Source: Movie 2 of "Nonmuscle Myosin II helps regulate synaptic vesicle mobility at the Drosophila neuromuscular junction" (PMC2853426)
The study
The authors use drugs, genetics and fluorescence recovery after photobleaching (FRAP) to ask whether myosin activity plays a part in synaptic vesicle movement inside unstimulated motor nerve terminals of dissected third-instar larvae.

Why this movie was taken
It is the drug-treated example, to be compared with an untreated control movie. The larva (elav C155 Gal4; UAS-sytGFP/Y) expresses synaptotagmin-GFP in neurons, a marker of synaptic vesicles (green). The preparation was kept for 30 min in 100 µM ML-9, an inhibitor of myosin light chain kinase, in saline with no added calcium. Single panel: type I bouton(s) on muscle 6/7, confocal, 100x water objective with 8x zoom. Sixty images over 2 min, about 2 s apart; after four baseline scans a small rectangle (24 x 30 pixels in the original image) is bleached with the laser, at about 8-10 s. Playback is compressed to 9 s. No clock or scale bar is visible in the frames seen.

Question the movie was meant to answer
How does the fluorescence in and around the bleached area behave over time in the presence of the drug?

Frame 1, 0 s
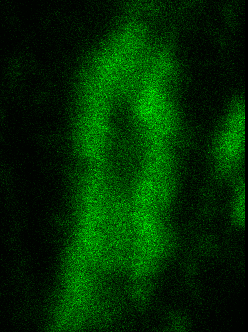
A motor nerve terminal on the larval body-wall muscle holds its synaptic vesicles in boutons, and here synaptotagmin-GFP, a vesicle membrane protein, reports where that pool sits. Single vesicles, about 40 nm across, are too small to resolve, so the smooth signal is the crowd. The vesicles form a broad band around the bouton's edge, surrounding a dimmer core. This matches the peripheral vesicle ring known from other work at this synapse, where the centre is probably occupied by cytoskeleton and mitochondria. Some tagged protein may also lie in the plasma membrane. Separate labelled profiles nearby are probably parts of neighbouring boutons.

With no added calcium and no nerve stimulation, evoked release should be minimal, so vesicle movement should mostly reflect resting mobility within the cytoplasm. Myosin light chain kinase phosphorylates the regulatory light chain of nonmuscle myosin II, which lets the motor work on actin. ML-9 should reduce that activity, although it can hit other kinases. Bleaching a patch will test whether unbleached vesicles still move in to replace the darkened ones.

For now the terminal is at its pre-bleach baseline. After 30 min in drug the vesicle band is still in place, with no bleached gap, so the inhibitor has not grossly dispersed the pool. A still frame cannot show whether its vesicles are moving.

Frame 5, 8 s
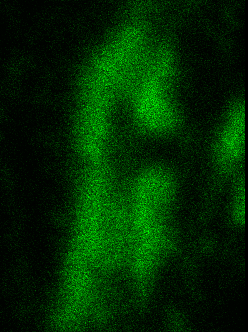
The vesicles in one short stretch of the bouton's band have just lost their fluorescence, because the laser destroyed their GFP. The vesicles themselves are presumably still there, now invisible among labelled neighbours. Over the four baseline scans the band kept its shape and brightness, so the pool as a whole was steady, although individual vesicles could have been exchanging places unseen. By 8 s one limb is cut through at close to background level, while the opposite limb and the neighbouring profiles stay bright, so the loss is local and not a release or dispersal of vesicles.

The gap spans the limb's full width, so unbleached vesicles could enter mainly from its two cut ends, with fewer available from the dim core. Both borders are still distinct, which suggests little mixing has occurred by this first post-bleach scan. That is too early to judge mobility under ML-9. Refilling would mean labelled vesicles, or tagged protein in the plasma membrane, moving in; a lasting gap would suggest the vesicles are held in place.

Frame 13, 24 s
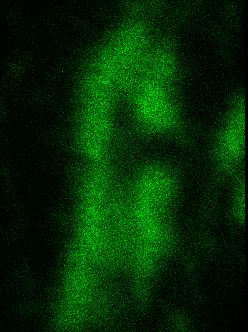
The vesicles flanking the bleached stretch have made little net headway into it. About 16 s after the first post-bleach scan, the gap is still dark across the limb's full width, and its two cut ends remain as separate bright stumps. Only about 6% of the lost signal has returned, most of it within the first 8 s or so. That small early part could be a minor mobile fraction, tagged protein in the plasma membrane, or GFP recovering from a reversible dark state. The unbleached limb keeps its brightness, so an overall loss of fluorescence is not hiding a substantial recovery. The neighbouring profile has already dimmed by roughly a tenth, which could be a slight change of focal plane or a local loss of its signal.

A freely diffusing soluble protein would be expected to refill such a small gap within seconds, so the synaptotagmin-GFP here is probably mostly on slow-moving vesicles, with little contribution from fast plasma-membrane protein. In other terminals, vesicles are held in clusters by synapsin and one another. With myosin activity reduced by ML-9, actin-based stirring or transport may be weakened too. Slow refilling alone cannot separate these causes, so attributing it to the drug depends on the untreated control.

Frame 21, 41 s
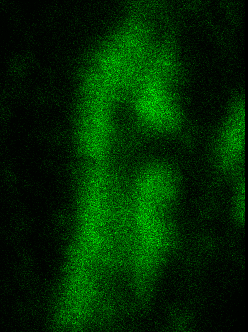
The vesicle pool still shows almost no exchange across the bleached stretch, about 33 s after the first post-bleach scan. The gap remains dark across the limb, and the stumps on either side keep their positions to within scan-to-scan variation. Exchange should run both ways, with bright vesicles entering as bleached ones leave and dim the flanks. The stumps show no clear dimming beside the gap, so this second sign of mixing is missing too, although a small exchange would be lost in the noise.

Vesicles above and below the imaged plane are probably partly bleached as well, because the laser passes through the bouton's depth, so they would offer little quick resupply. The lasting gap fits vesicles tethered to one another or to the cytoskeleton, or vesicles that lack active actomyosin movement under ML-9. This movie alone cannot tell these apart.

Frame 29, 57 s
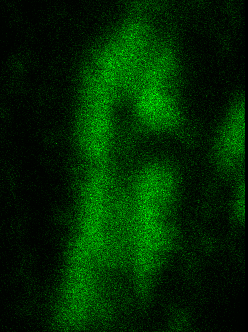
The vesicle pool remains nearly static on this timescale, with no clear refilling about 49 s after the first post-bleach scan. The bleached stretch is still dark across the limb, and changes at its two borders stay within scan-to-scan variation. The dense vesicle cluster beside one border also keeps its shape and has not spread into the gap. A steady cluster alone could hide vesicles swapping places, but together with the unfilled gap it suggests that few vesicles are leaving their neighbourhood.

Small jiggling about a tether could still be going on, since it would not carry vesicles across the gap. If the gap is roughly a micrometre long, judging from typical bouton sizes, free diffusion of vesicles would probably have begun to blur it by now, so some restraint is likely. Whether ML-9 adds to that restraint still depends on the control.

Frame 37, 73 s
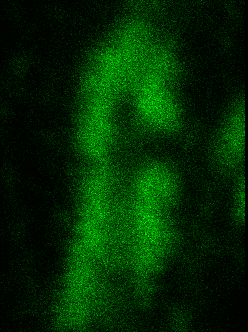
The vesicle pool still has not visibly refilled the bleached stretch, about 65 s after the first post-bleach scan. The gap stays dark across the limb, having regained only about 8% of its lost signal, and the flanking stumps keep their places relative to the rest of the bouton. No labelled cluster enters from either end, so there is no sign of directed transport through this part of the bouton either.

The terminal is not perfectly still. The neighbouring profile has been fading steadily and has lost well over a third of its signal, and the vesicles bridging the two limbs at one end of the bouton are about a tenth dimmer, while the limbs themselves hold their brightness. A slow change of focal plane would probably do this, so a small recovery or loss could be masked, although refilling of most of the gap could not. Spontaneous fusion of single vesicles is known to continue at this synapse without stimulation, but it would probably turn over too few vesicles in a minute to affect the gap. Most vesicles near the gap are therefore probably confined locally, and the share of that confinement due to ML-9 remains a question for the control.

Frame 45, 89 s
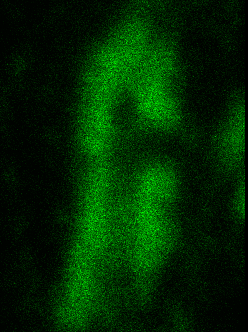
The vesicle pool remains essentially immobile at this scale: about 81 s after the first post-bleach scan, labelled vesicles have still not bridged the bleached stretch. The gap is dark across the limb, both stumps end close to where they did before, and the unbleached limb is nearly unchanged. The dense cluster beside the gap is a few per cent dimmer, along with the continuing fade of the bridge between the limbs and of the neighbouring profile. This could be a trace of bleached vesicles mixing in, but the fading far from the gap makes slow focal drift likelier. The gap's persistence also argues against much GFP recovering spontaneously from a reversible dark state, so the bleach is a fair marker of the vesicles that were there.

Besides tethering and reduced myosin activity, a third possibility is that prolonged exposure to a high ML-9 dose has slowed vesicles through other kinases or by impairing the terminal's general health. The bouton's preserved outline and vesicle band argue against gross deterioration, but do not show that its metabolism is normal. The control can show whether the drug matters; genetic reduction of myosin would better test whether myosin is the target.

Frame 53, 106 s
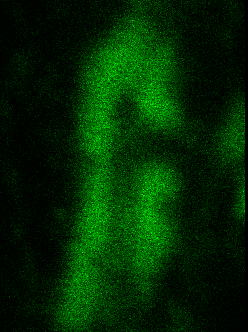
The vesicle pool is still barely filling the bleached stretch, about 98 s after the first post-bleach scan. The gap remains dark across the limb, with only about a tenth of its lost signal regained, and both stumps end close to where they did. Labelled vesicles do not spread inward as a visible front, and the slow dimming of the neighbouring profile and of the bridge between the limbs continues.

The long wait now puts a rough limit on mobility. If the gap is about a micrometre long, an effective diffusion coefficient of a thousandth of a square micrometre per second should by now have restored roughly a third of the lost signal, so the typical vesicle here is probably several times slower than that. At frog and mouse motor terminals, values of about 0.003 to 0.005 have been reported (cited in PMC5423771). A free 40 nm particle in water would diffuse many thousands of times faster, so crowding by itself is an unlikely explanation, and binding or caging is probably involved. The faint haze inside the gap could be out-of-focus light or a small mobile fraction; slow focal drift makes these hard to separate, and the share due to ML-9 still needs the control.

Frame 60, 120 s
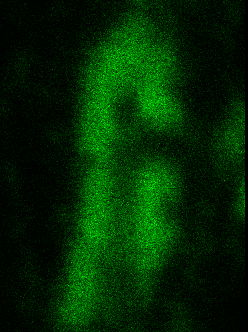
The vesicle pool ends the recording with almost no refilling of the bleached stretch, about 112 s after the first post-bleach scan. The two flanking stumps are still separated by a dark gap, and roughly a tenth of the lost signal has returned, more than half of it in the first 16 s. The neighbouring profile has lost more than half its signal and the bridge between the limbs about a fifth, yet the unbleached limb is as bright as before, so the field has probably drifted slightly in focus without hiding any large recovery.

The likeliest picture is vesicles held in local clusters, with too little active actomyosin movement to carry them between neighbourhoods. A small mobile fraction, or recovery over many minutes, remains possible. In other work, vesicles in unstimulated fly terminals recover quickly after bleaching (PMC4111356). In the companion untreated movie the bleached stretch regains about two thirds of its lost signal over the same period, and its gap is largely closed by about 40 s. Near-immobility is therefore not the usual resting state here, which supports a drug effect, although each movie shows only one bouton. Myosin light chain kinase, and through it myosin II, is the probable but not proven target.

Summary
Synaptic vesicles in this motor terminal form a broad band around the bouton's edge, reported by synaptotagmin-GFP, with a dimmer core. No calcium was added and the nerve was not stimulated, so any exchange should mostly reflect resting mobility. ML-9 should lower myosin light chain kinase activity, and with it nonmuscle myosin II. At 0 s the band is continuous. By 8 s the laser has darkened the vesicles in one short stretch, leaving two labelled stumps. At 24, 57, 89 and 120 s the stretch is still dark and the stumps have not joined; about 6% of the lost signal returns by 24 s and about 10% by the end. The vesicles beside the gap are therefore probably confined locally, by tethering, weak actomyosin movement or both. The terminal is not perfectly steady: it shifts sideways by about a tenth of the gap's length, and a neighbouring profile fades throughout. Slow focal drift is likely, so a small recovery or loss could be masked.

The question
In ML-9, the bleached area recovers only about a tenth of its lost signal over about 112 s, after correction for sideways drift and for the brightness of the unbleached band. The 0 s frame shows the intact band, and the 24, 57, 89 and 120 s frames show the same gap across the limb. Around it, the flanking vesicles neither spread clearly inward nor dim distinctly beyond what focal drift could explain, so exchange is small in both directions. In the untreated companion movie, the same measurement gives about two thirds of the lost signal regained, and the gap largely closes by about 40 s. Vesicles in unstimulated fly terminals are also described as mobile in other work (PMC4111356). The contrast supports slowed vesicle movement in the drug, but it compares one bouton with another. It does not show that myosin II is the target; the companion movie with myosin II knocked down also recovers less than the control, by a little over a quarter, which fits that idea.

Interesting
1. The vesicle band is uneven, and its unevenness lasts. The dense cluster beside the gap persists from 0 to 120 s, and a thin spot in the opposite limb can be followed throughout. Clusters may sit at active zones, and thin spots beside mitochondria. I am fairly sure of the persistence, not the cause. Co-imaging Bruchpilot and a mitochondrial marker would test this.

2. The neighbouring profile fades gradually from soon after the bleach and has lost more than half its signal by 120 s. The bridge between the two limbs fades by about a fifth, while the limbs keep their brightness, so bleaching by the scans alone does not explain it. Focal drift is likeliest; vesicle loss or local rearrangement is possible but weakly supported. Time-lapse z-stacks without a bleach would separate them.

3. A shallow notch between the two limbs at the bouton's end fades by 89-120 s, because the notch brightens a little while the outer shoulder beside it dims. Vesicles may be rearranging slowly there while staying fixed elsewhere, but a changed focal plane could do the same. Confidence is low. Photoactivatable synaptotagmin, followed in three dimensions with and without ML-9, would show real movement.

